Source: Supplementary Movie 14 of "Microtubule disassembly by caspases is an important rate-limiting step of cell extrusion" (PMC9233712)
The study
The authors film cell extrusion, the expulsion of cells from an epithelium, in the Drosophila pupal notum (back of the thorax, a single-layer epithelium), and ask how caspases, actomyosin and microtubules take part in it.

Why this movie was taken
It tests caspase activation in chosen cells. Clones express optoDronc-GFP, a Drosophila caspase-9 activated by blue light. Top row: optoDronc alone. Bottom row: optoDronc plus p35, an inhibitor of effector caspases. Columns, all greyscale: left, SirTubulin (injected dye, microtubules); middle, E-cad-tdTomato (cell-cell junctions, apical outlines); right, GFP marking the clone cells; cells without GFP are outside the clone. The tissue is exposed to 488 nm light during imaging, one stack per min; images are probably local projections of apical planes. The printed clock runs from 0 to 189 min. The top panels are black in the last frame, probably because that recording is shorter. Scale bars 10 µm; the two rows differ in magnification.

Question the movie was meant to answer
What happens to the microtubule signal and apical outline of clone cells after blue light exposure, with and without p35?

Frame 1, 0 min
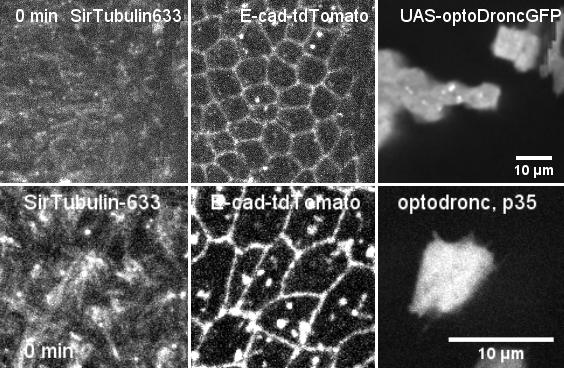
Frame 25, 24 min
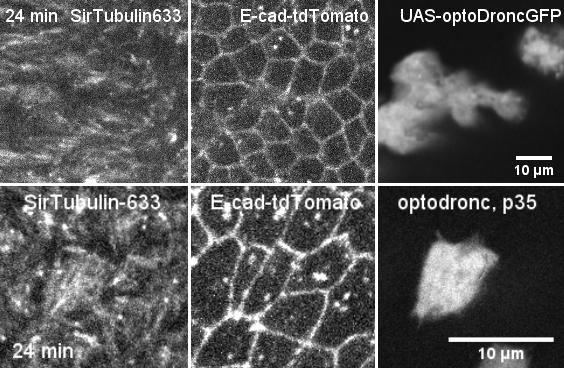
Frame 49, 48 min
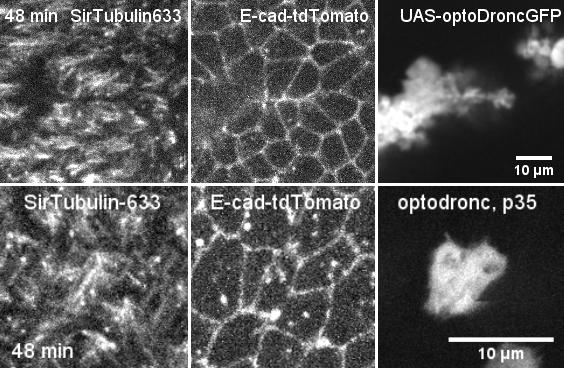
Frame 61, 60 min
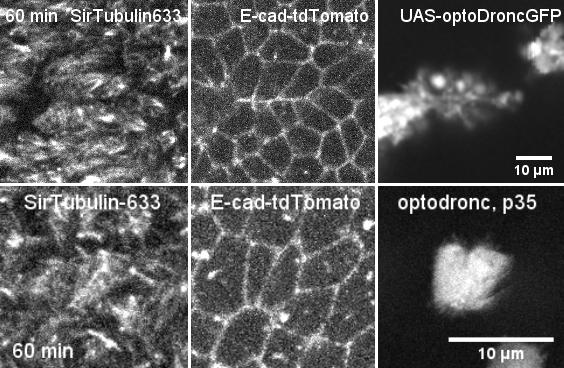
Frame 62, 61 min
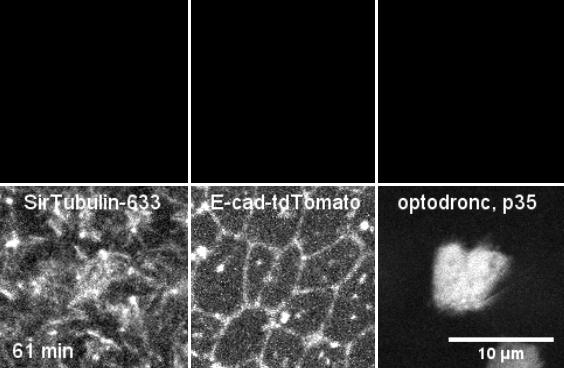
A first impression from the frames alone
P35 cells slowly lose about half their apex, then stall without closing. Seen: the pair's combined outline drifts from about 36-37 µm² to about 29 by 60 min and about 20 by 109 min, then nearly stops. Adjacent cells do not shrink in step, and no SirTubulin is lost. Inference: there may be a slow constriction that does not need effector caspases, perhaps Dronc acting on actomyosin, with effector caspases needed for completion. Ordinary area fluctuation, crowding by neighbours or incomplete p35 inhibition could also explain it.

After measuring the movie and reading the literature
Caspase-blocked cells shrink their tops slowly
When light switches on the death-starting enzyme but the enzymes that carry out death are blocked, many of the fly skin cells measured still shrink their outer surface slowly over two hours, and the source paper already plots this and shows this same pair of cells.

Cells leaving the fly notum normally close their apical face within about half an hour, as effector caspases bring about loss of microtubules. Here light activates caspase-9 (Dronc) while p35 blocks the effector caspases. What drives any remaining constriction cannot be tested in these movies: none that I opened shows p35 alone or an unlit clone.

The shrinkage itself is real in this one pair. Two segmentations with different seeds agree that combined area falls from about 32.7 µm² to 23 at 90 min and 19.3-19.7 at 109. Both cells end smaller, mostly the right one. By 90 min the pair is at 0.70 of start, two neighbours at 0.87 and 1.00, though the first dipped to 0.82 at 75 min. A third, the left neighbour, is steady from 60 to 157 min. Microtubule dye shows no sustained loss and later rises. By eye, cells with optoDronc alone collapse within about 20-40 min.

The stall is not established. One method is flat from 109 to 126 min, then reaches 16.6 µm² at 157; the other fails after 109 min. E-cadherin contrast has by then dropped about threefold.

In the mock row of Supplementary Movie 20, 6 of 10 tracked GFP-positive cells shrink below 0.85 of start at 120 and 194 min; four do not, and two of these grow. Among GFP-low cells, 3 of 10 are below 0.85 at 120 min and 1 of 10 at 194, with several poorly tracked. So the effect repeats in a majority, not all. Brighter cells shrank more, but this was noticed afterwards, in one clone, and starting size is a confounder.

The source paper already reports it. Fig. 4e shows this same pair at 0, 45, 90 and 135 min; Fig. 4f,g average more than 99 cells from two pupae, with perimeter reaching about 0.72 at 200 min, microtubules kept and cells rounding. The authors read this as slow constriction from increased contractility or line tension, in line with their vertex model, show late myosin II, and find that colcemid speeds it. Their replies say many of these cells do not finish within the movie.

The reader's idea of actomyosin-driven constriction is therefore close to the authors' own. That Dronc acts without effector caspases remains inference: leaky p35 inhibition is not excluded, though retained microtubules argue against a large leak. A true plateau is possible but unlikely, since the paper's average keeps falling. The finding is sound but already reported, and I score it low.

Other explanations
1. Incomplete p35 block (leaky effector caspase activity). For: slow and variable; no sensor in these cells. Against: no sustained SirTubulin loss, expected if effector caspases were active (inference). About 0.35; not excluded.
2. Light- or Dronc-independent change: p35 alone, crowding or drift. For: no control; 3 of 10 GFP-low cells are below 0.85 at 120 min; upper-right neighbour at 0.82 at 75 min; the paper finds extra small cells in hid-RNAi clones (Fig. 4i). Against: only 1 of 10 GFP-low cells is small at 194 min; two neighbours of the pair are 0.87 and 1.00 at 90 min. About 0.2 as main cause.
3. Bleaching or focus. For: E-cad contrast falls threefold. Against: the pair is at 0.70 by 90 min while junctions are readable, and two segmentations agree to 109 min. About 0.05 for the shrinkage; about 0.4 for the apparent stall.
4. Real plateau needing effector caspases to finish. For: 109-126 min flat by one method; Movie 20's eight brightest cells bottom near 120 min and partly recover (162 to 196 µm²). Against: decline resumes by 157 min; the paper's mean keeps falling. About 0.2.

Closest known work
PMC9233712 (source; figures and keyword passages opened): same pair, same slow constriction, microtubule retention and contractility reading. Left over: area rather than perimeter for one pair, a doubtful pause, and a post hoc link between GFP level and shrinkage in one clone. Ref. 21 of that paper is cited for slower extrusion with p35; three searches did not find it and I have not read it. PMC13687027 (keyword passages opened): same optoDronc and notum, about caspase thresholds and memory; no slow p35 constriction in the passages returned.

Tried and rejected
- First Movie 20 tracking over-split cells and set the clone threshold too low; rerun with hand-merged labels.
- My first grouping (GFP > 95 versus 60 or less) left out two dimmer GFP-positive cells (GFP 92 and 63), neither of which shrank by 194 min; they are now counted, which lowers the count from 6 of 8 to 6 of 10.
- Of the outside cells, by eye in a check, only 19, 28, 11 and 68 kept good outlines at the times shown; 74, 69, 52 and 62 started with wrong outlines, 42 was wrong at 194 min. Their ratios are weak controls.
- The independent-seed segmentation is used only to 109 min for the pair and 90 min for neighbours; it leaks later.
- GFP area rejected as an apex proxy (basal spread).
- The optoDronc-only row was judged by eye; the colcemid row's tracks were not used.
- A firm stall was rejected.

